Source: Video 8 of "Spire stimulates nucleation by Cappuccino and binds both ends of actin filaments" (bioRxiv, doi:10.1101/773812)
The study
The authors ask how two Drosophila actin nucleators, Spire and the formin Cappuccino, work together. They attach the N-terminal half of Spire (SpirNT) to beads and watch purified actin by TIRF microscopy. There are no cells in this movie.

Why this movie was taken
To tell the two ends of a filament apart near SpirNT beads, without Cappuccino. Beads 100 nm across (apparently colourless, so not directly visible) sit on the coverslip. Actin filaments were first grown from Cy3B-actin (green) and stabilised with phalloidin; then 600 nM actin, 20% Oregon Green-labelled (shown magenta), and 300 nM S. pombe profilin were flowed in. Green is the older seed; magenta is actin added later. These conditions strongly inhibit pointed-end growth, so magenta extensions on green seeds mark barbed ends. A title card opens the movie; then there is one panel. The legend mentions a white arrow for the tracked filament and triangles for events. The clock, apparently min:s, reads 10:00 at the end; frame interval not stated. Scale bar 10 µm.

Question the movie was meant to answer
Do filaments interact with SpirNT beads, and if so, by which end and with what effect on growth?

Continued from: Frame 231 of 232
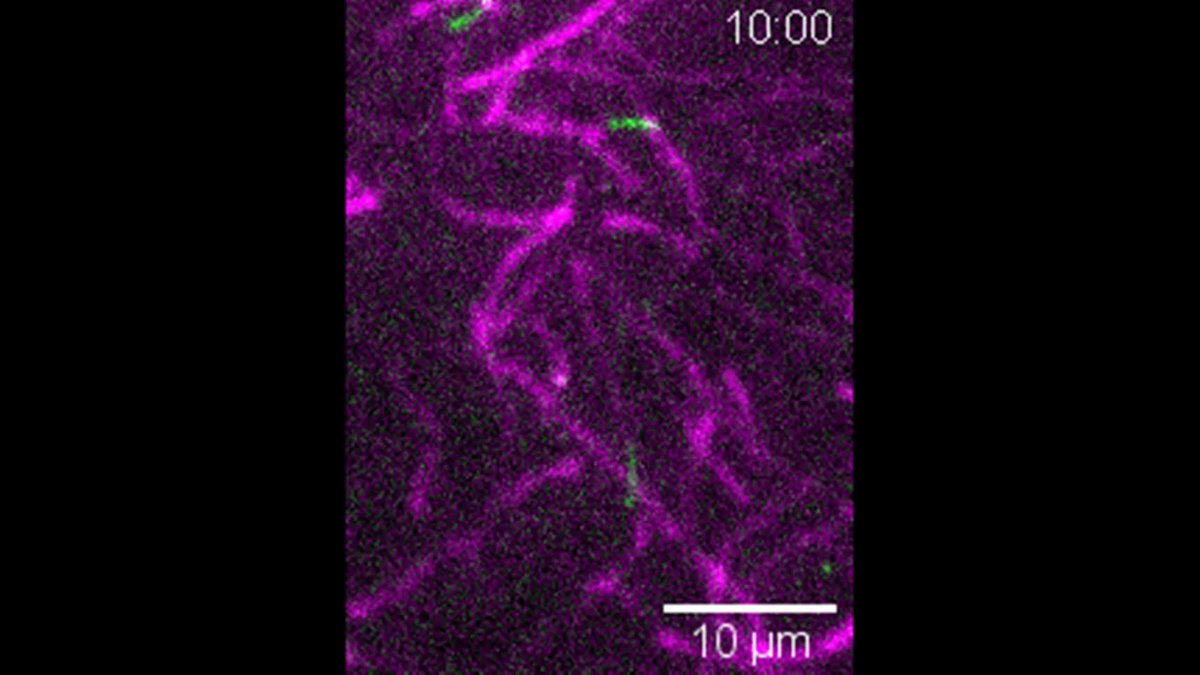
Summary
Profilin-actin adds almost only to barbed ends, so Oregon Green actin on a Cy3B seed reveals filament polarity. From about 01:03 to 04:54 the tracked filament diffused freely while its barbed end grew about 1 µm per minute. By 05:00 that end had met an immobile dual-labelled spot, probably a SpirNT bead carrying actin. It stayed there until 06:21 while the pointed-end seed swung around it, and its segment stayed at about 9–10 µm with no upward trend. By 06:24 it had detached. The freed segment then lengthened to about 10 µm at 07:33 and 12 µm by 08:03–09:24, with a brighter outer end, so growth resumed. The same spot also started at least three short filaments (from about 01:15, 03:21 and 07:00). Each stayed attached by its base and grew outward at roughly 1.2–1.4 µm per minute before leaving, the second while the tracked end was held beside it. A further filament bound by 06:42 stayed near 4 µm until at least 09:12, when free growth would have added 2.5 µm or more.

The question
Yes for barbed ends. Frames 129–151 show the Oregon Green tip fixed at the spot while the seed swings free, and the hold ends after 80–90 s. Cappuccino was absent, so neither capture nor release needs it. Growth stalled during capture: the held segment showed no net gain, while a short filament on the same spot grew about 1.3 µm per minute, and the freed end later regained growth (frames 183–222). This fits reversible capping by SpirNT, as reported for mammalian Nt-Spire in solution (PMC3934834). The short outward-growing filaments suggest that the bead also nucleates filaments and holds their pointed ends, and the constant 4 µm filament suggests a second capped barbed end, but no seed marks the polarity of either. The bead is unseen, so an actin aggregate remains possible, and one fully marked capture cannot show how often each occurs.

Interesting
1. One spot seems to hold both kinds of end at once: a growing stub beside a stalled, captured barbed end. Separate SpirNT molecules on the bead could grip each. I am confident of the different growth but less so of the stub's polarity; two-colour pulses of new actin would show where subunits join it.

2. The released barbed end returned to within a few µm of the bead after 08:45 and passed it at 09:18–09:33 without recapture, although another filament stayed tethered for over two minutes. Capture may need an end to meet free WH2 domains, so available SpirNT could limit it. Confidence is low with one filament; vary SpirNT density and count encounters per capture.

3. The second filament swung through about 100° (09:06–09:12) without detaching. A flexible linker may let SpirNT hold an end without fixing its direction, which would suit anchoring in a mobile network. I am confident of the swinging but not of its cause; compare longer and shorter linkers, and include SpirNT-free and visible beads to exclude aggregates.

